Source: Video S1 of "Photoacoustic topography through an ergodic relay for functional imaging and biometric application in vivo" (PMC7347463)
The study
The authors build a fast widefield photoacoustic imaging system that uses a single ultrasonic detector, and test it in living mice for functional imaging of the brain and for recognising blood vessel patterns.

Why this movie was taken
It belongs to the oxygen challenge test. An anaesthetised female Swiss Webster mouse, scalp removed and skull intact, breathes 95% oxygen, is switched to 5% oxygen for 3 min, then returned; two cycles were performed. No dye or label is mentioned for this test: light at 620 nm is absorbed mainly by deoxy-hemoglobin in blood. The main panel shows the brain vasculature; colour gives the fractional change in photoacoustic signal (0 to 60%, dark blue to dark red). Below it, a red trace marks the challenge window and a white trace the signal change (Δ signal). Images were recorded at 50 frames/s and averaged over time (20 s window). The clock is in seconds; scale bar 500 µm.

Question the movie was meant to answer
Does the 620 nm signal in the brain vessels change when inhaled oxygen is altered, and if so, where and with what time course?

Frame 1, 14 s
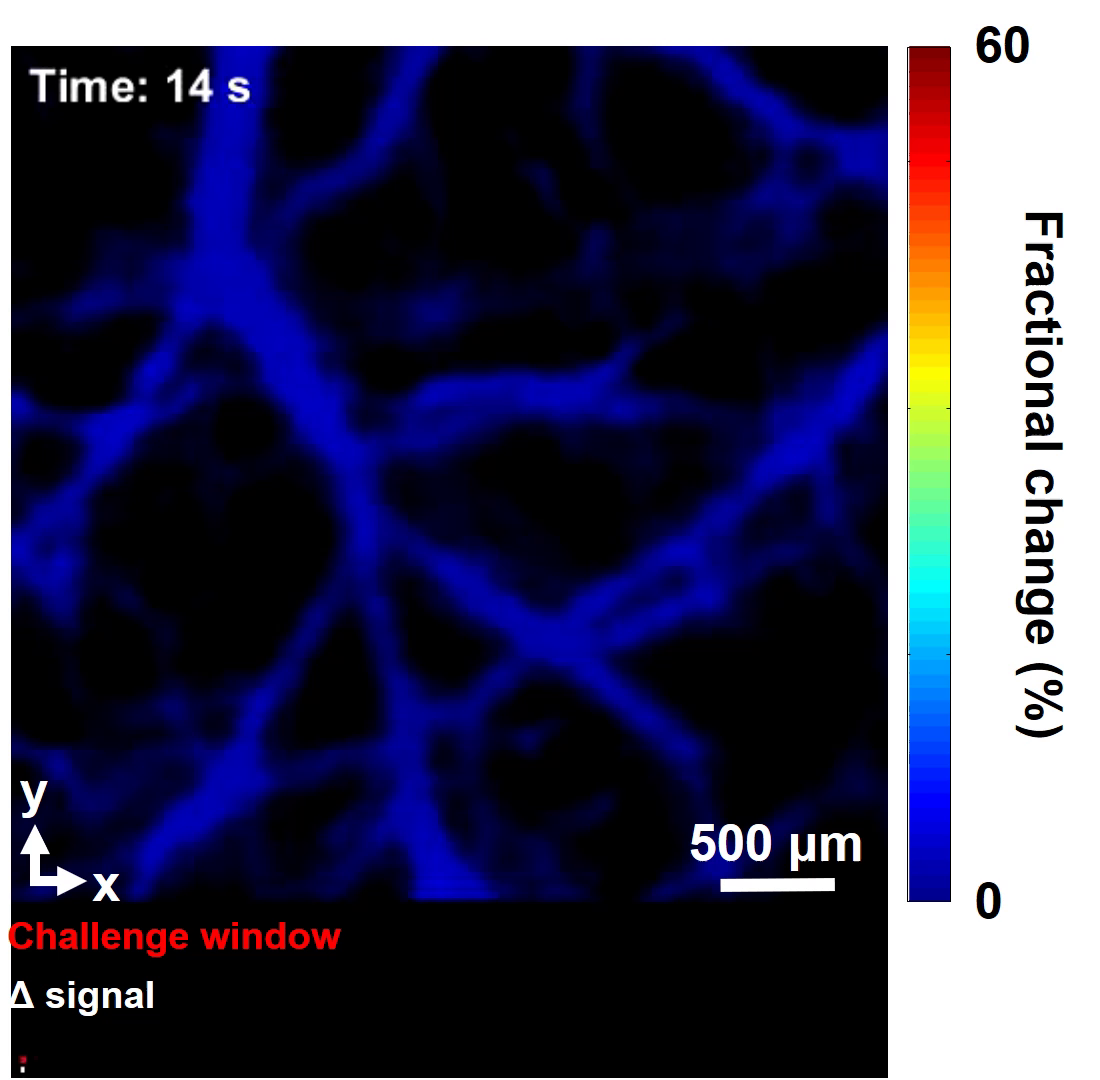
The mouse cortex is supplied by a branching network of surface vessels: pial arteries feed arterioles that dive into the tissue, capillaries unload oxygen to neurons and glia, and veins collect the blood. Here trunks split and rejoin across several millimetres of brain. The dark gaps between them are not bloodless, since cortical capillaries are far too fine to show at this scale. Arteries and veins cannot be separated by this map alone, although the broader trunks are probably veins.

The contrast comes from hemoglobin inside red cells. At 620 nm the deoxygenated form absorbs several times more light than the oxygenated form, so the signal should rise as hemoglobin gives up oxygen. It also depends on how much blood a vessel holds, so dilation could add to it. The experiment will drop inhaled oxygen from 95% to 5%, starving the lungs' supply to arterial blood, then restore it.

At 14 s the brain is at its oxygen-rich baseline: every visible vessel sits near zero fractional change, and the challenge and Δ signal traces have only just begun, at their low starting level. Arterial hemoglobin is presumably almost fully saturated, while venous blood already carries some deoxy-hemoglobin left by normal cortical oxygen use.

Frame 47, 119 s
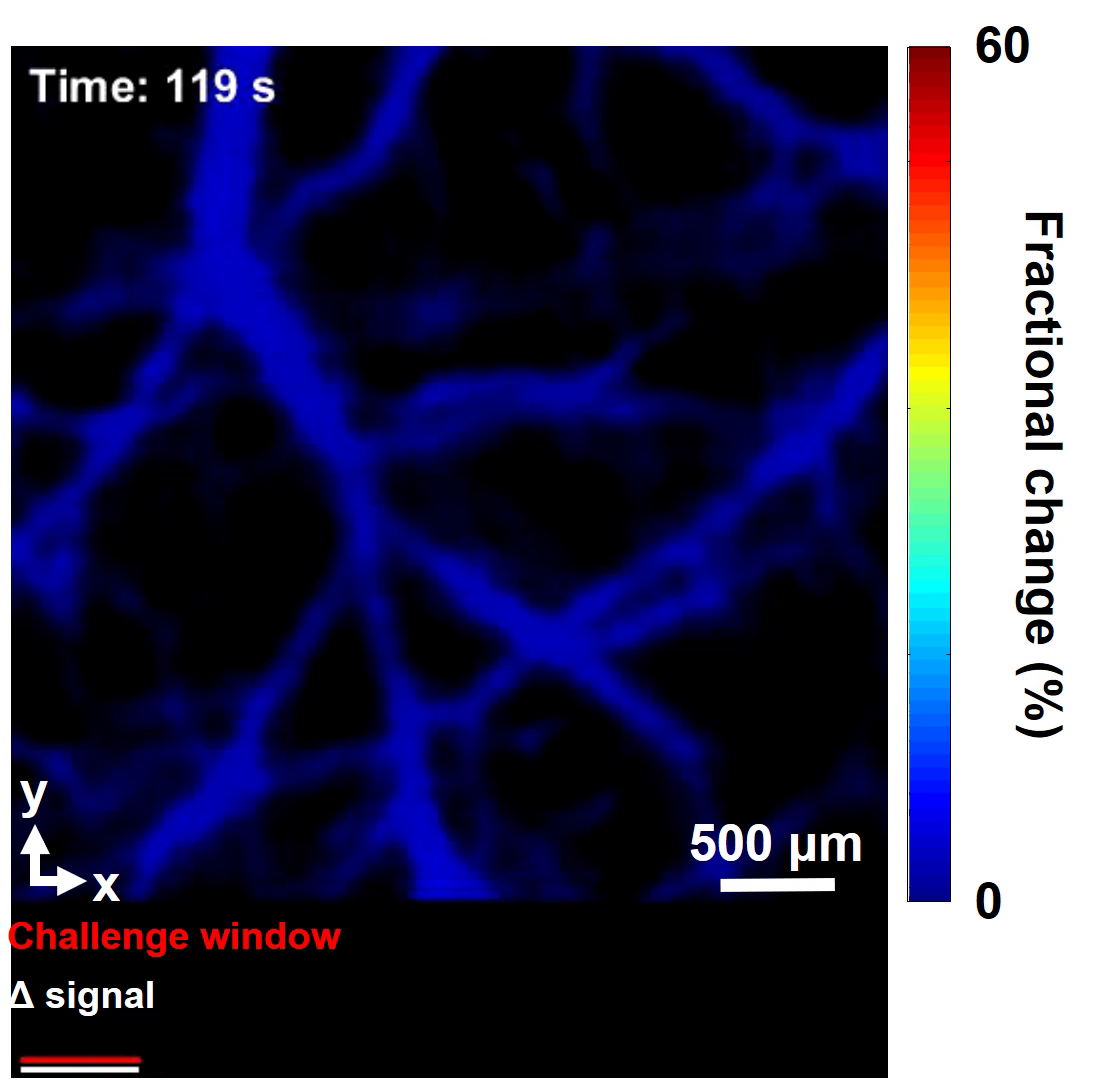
The cortex stays in its oxygen-rich steady state for nearly the whole interval: the challenge trace has not stepped, so the mouse is presumably still breathing 95% oxygen, and the Δ signal trace stays flat. The vessel map is almost as quiet. Several side branches settle downward by about 1-2 percentage points over the first 80 s, while the broad trunk and the crossing of two large branches hold still; then everything is steady until about 113 s, when all vessels edge up together by roughly half a percent. The simplest explanation is that oxygen delivery by blood flow is keeping pace with what neurons and glia consume, so hemoglobin saturation and blood volume barely drift under anaesthesia.

The early settling is too small to assign to oxygenation, vessel filling or signal normalisation. Heartbeat and breathing pulsations would not show, because the 20 s averaging smooths them out; slow vasomotion would also be blunted. This quiet stretch of about 100 s is the control for the test: spontaneous change here is a couple of percent, so only a much larger sustained rise after the gas switch could be credited to hypoxia.

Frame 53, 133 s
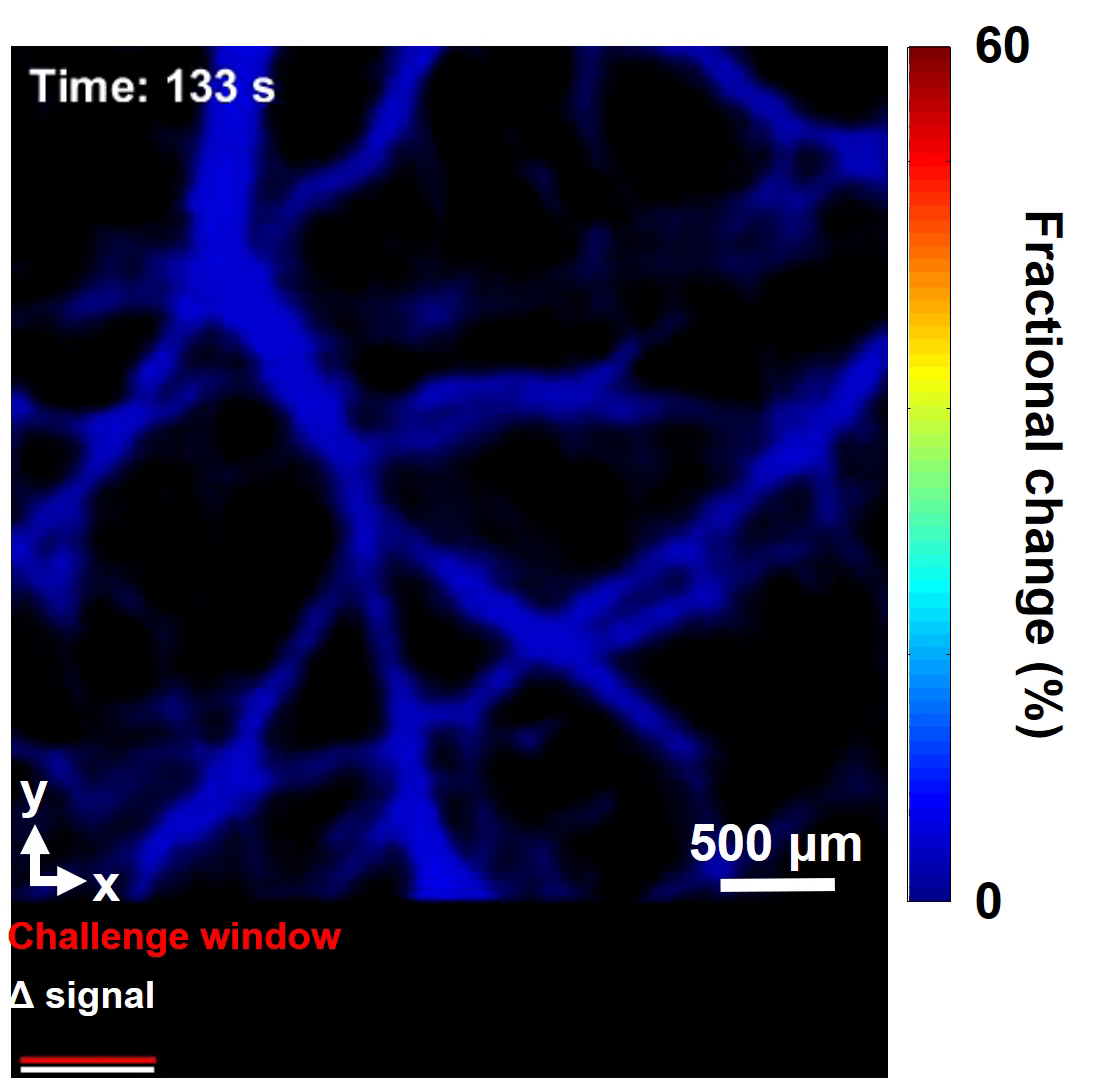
The cortical blood is still essentially at its oxygen-rich baseline, with perhaps the first hint of a drift. The deoxy-hemoglobin-weighted signal creeps up by what looks like no more than a percent or two, in small steps in the same direction from 119 to 133 s. Trunks and branches rise together, so no single territory is using more oxygen or filling with more blood, as local neural activation would produce.

The challenge trace has not stepped and the Δ signal trace still looks flat, so this faint rise cannot yet be credited to low oxygen. A slow change in breathing, anaesthetic depth or blood volume could shift all the vessels this way, as could drift in light output. If the 20 s average reaches forward in time, it could also blend in the start of a coming response. A true hypoxic response should grow well beyond this once inhaled oxygen falls.

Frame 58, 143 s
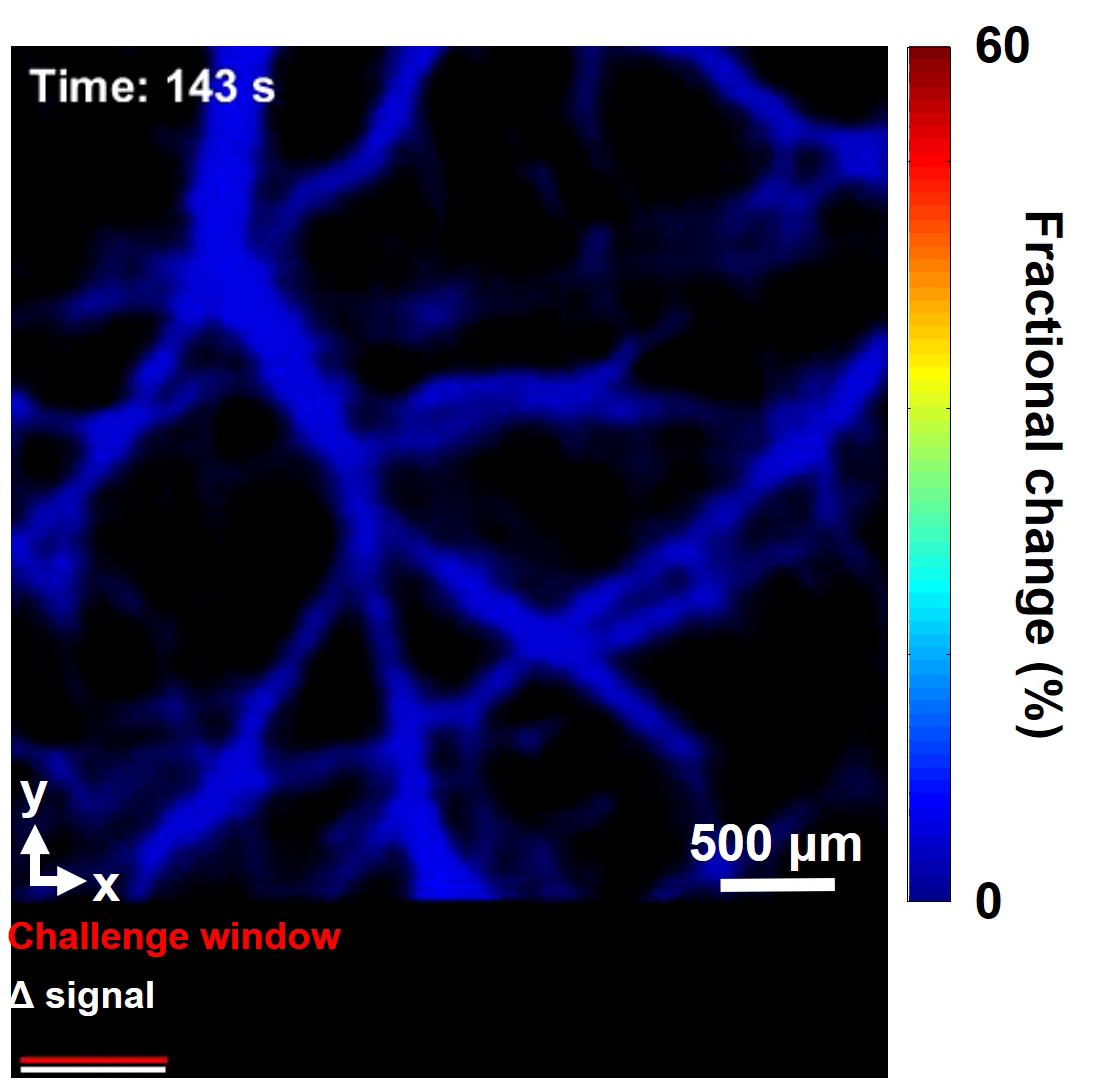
The cortical blood continues its faint drift away from the oxygen-rich baseline. Between 133 and 143 s the deoxy-hemoglobin-weighted signal gains perhaps another percent, again in the same direction and across trunks and branches together. The challenge trace is still low and Δ signal is flat at its plotted scale, so this is not yet a demonstrated response to low oxygen.

The persistence makes random flicker less likely, but not slow instrument drift. Physiologically, hemoglobin's sigmoid binding curve matters: on 95% oxygen, arterial blood normally sits on the flat top, where a modest fall in oxygen pressure releases almost nothing. A small real rise in deoxy-hemoglobin would therefore more likely come from venous blood, for instance if cerebral flow slackened slightly against steady neuronal consumption. A little more blood per vessel could also contribute. One wavelength cannot separate these.

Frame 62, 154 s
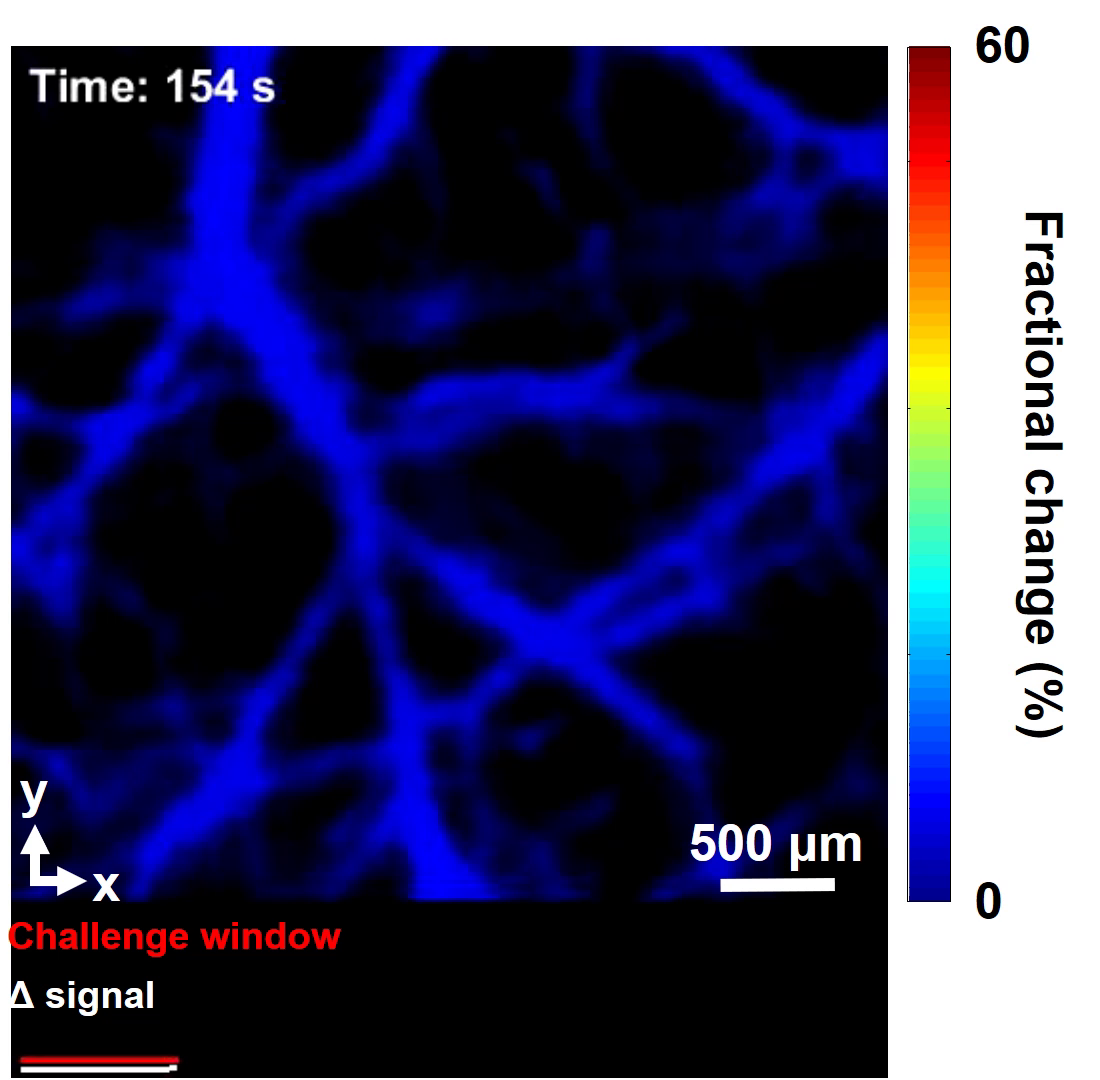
The cortical blood keeps moving away from baseline, and the change is now large enough to register in the Δ signal trace, which lifts in small steps from about 145-150 s and by 154 s has gained only a few percent of its plotted range. The deoxy-hemoglobin-weighted signal gains perhaps another percent, along trunks and branches alike. That uniformity suits a change shared by the whole network better than a local event in one vessel, but it cannot tell saturation from blood content, because the map colours what looks like a fixed vessel outline and would not show dilation.

The challenge trace is still low, so the rise precedes the marked gas switch. Real hypoxia should lag the switch: oxygen-rich gas must first wash out of the lungs, and arterial oxygen pressure must fall a long way before hemoglobin begins to desaturate. Forward averaging could explain the newest step, but not the creep at 133 s, as I suggested: even a 20 s look-ahead would end at 153 s, before any marked switch. Slow physiological or instrumental drift, or an imprecisely timed marker, remains possible.

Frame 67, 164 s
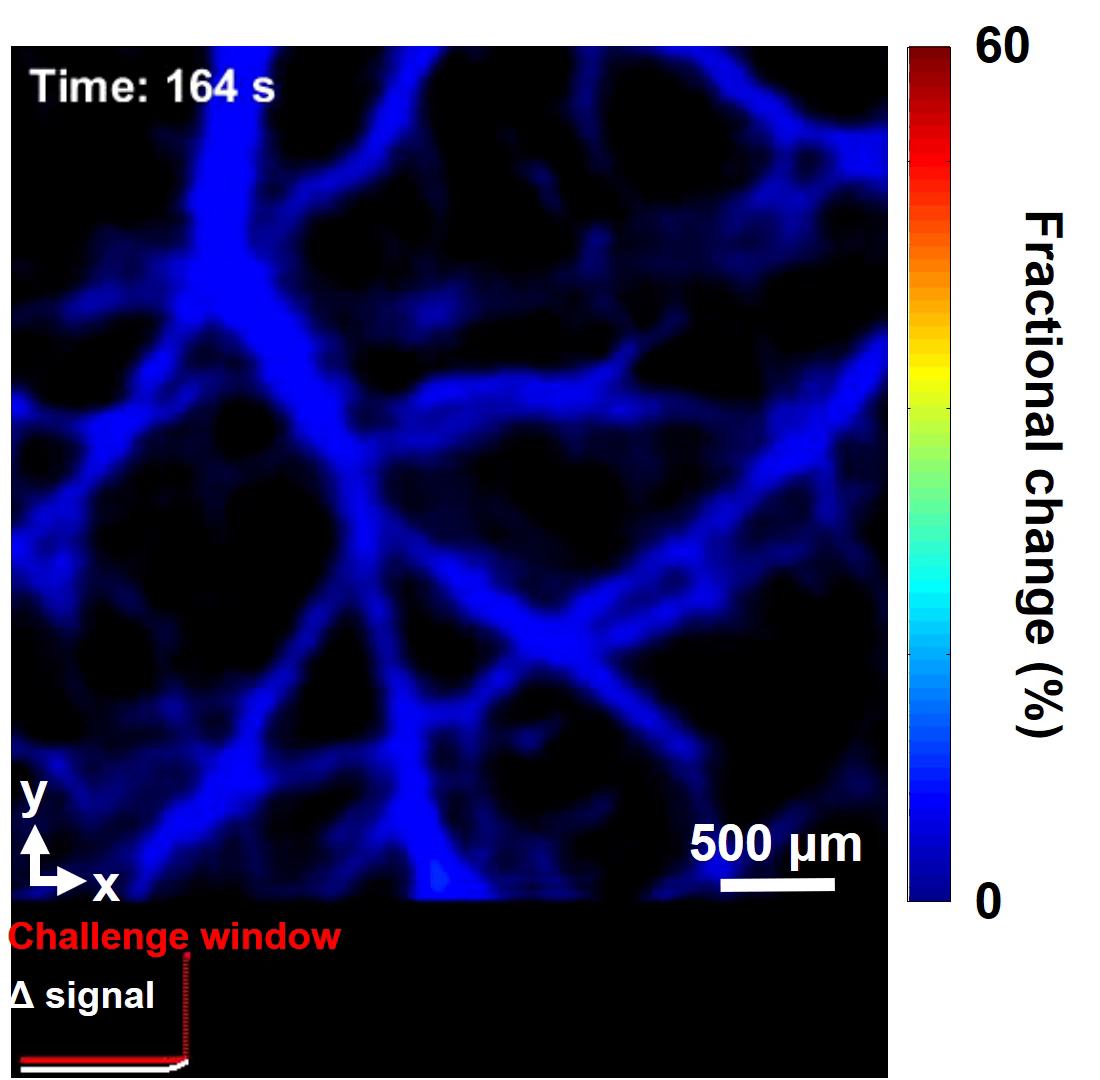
The cortical blood is now entering the low-oxygen challenge: the challenge trace steps up between 161 and 164 s, presumably marking the switch to 5% oxygen. The deoxy-hemoglobin-weighted signal was already climbing, and Δ signal keeps rising from 154 to 164 s without an obvious jump at the switch. Trunks and branches gain together, with the broad trunks now roughly 7% above baseline.

Only a few seconds have passed since the marker, and fresh gas must still replace the oxygen-rich gas in the lungs before desaturated blood reaches the brain. Most of this rise therefore cannot be hypoxia that began at the marked switch, unless averaging blends in later data or the marker is late.

One broad trunk at the field edge shows a small patch slightly above the rest. If it is a vein, its partly unloaded hemoglobin sits on the steep part of the binding curve and would respond early, but an edge artefact is equally possible.

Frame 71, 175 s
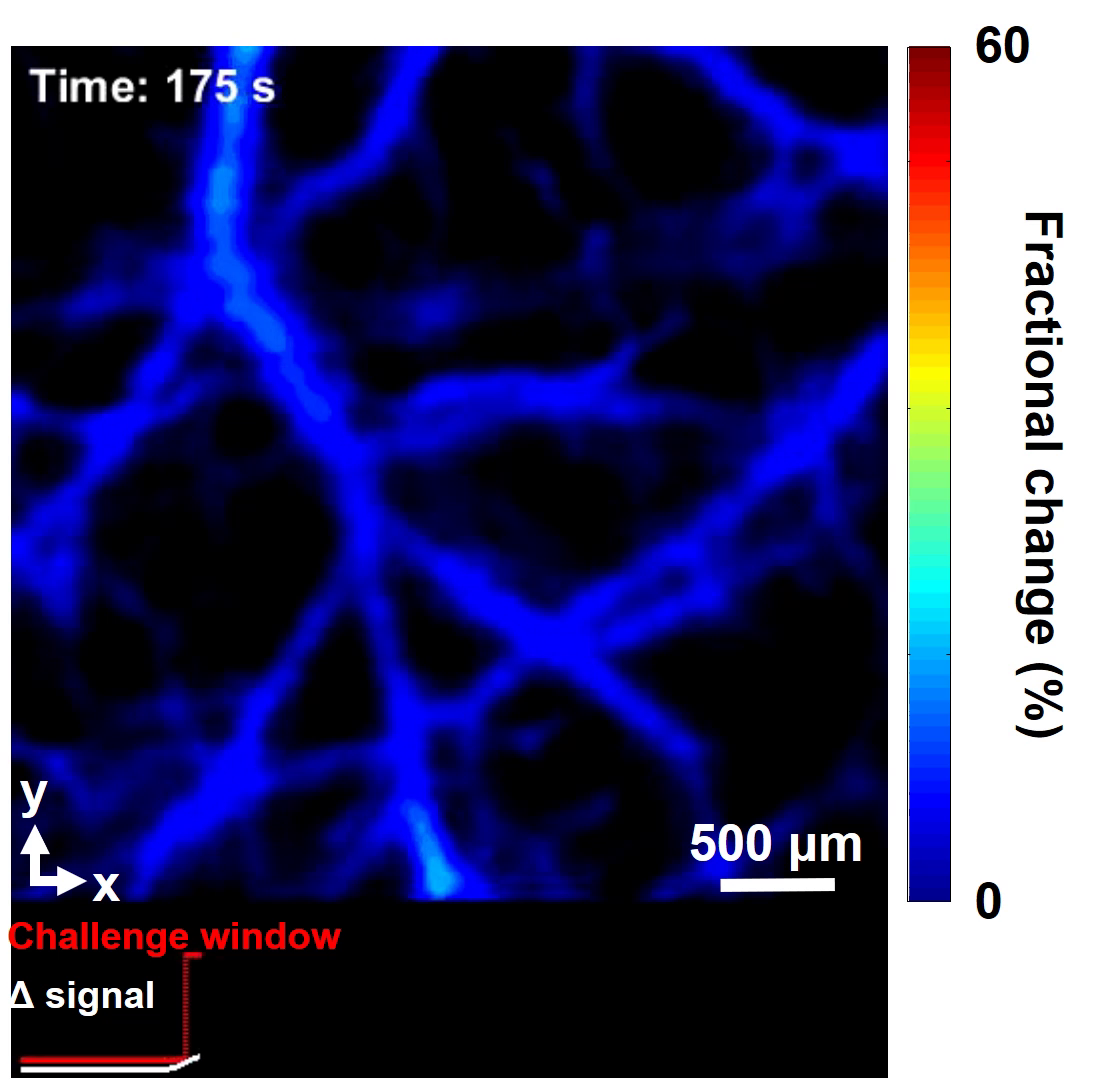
Blood in the broad trunk is pulling ahead of the rest of the network, the first clear regional difference and what early desaturation under low oxygen would look like. By 168 s a small stretch of its upper part stands out, and by 175 s most of that length is roughly 10 to 15% above baseline. The patch at its opposite end grows inward to about 15%, which weakens my edge-artefact reading. The narrower middle and side branches gain much less, and Δ signal keeps climbing.

The challenge stays on, and 11 to 14 s after the marker is plausible for lung washout and circulation to the brain. If this trunk is a draining vein, less oxygen arriving and continued neuronal consumption would raise its deoxy-hemoglobin early.

The spread need not trace a blood front: pial venous blood typically moves millimetres per second, far faster. A graded rise is likelier, strongest along the vessel's core, where surrounding tissue dilutes the signal least. Added blood volume remains possible, since this map cannot report vessel width.

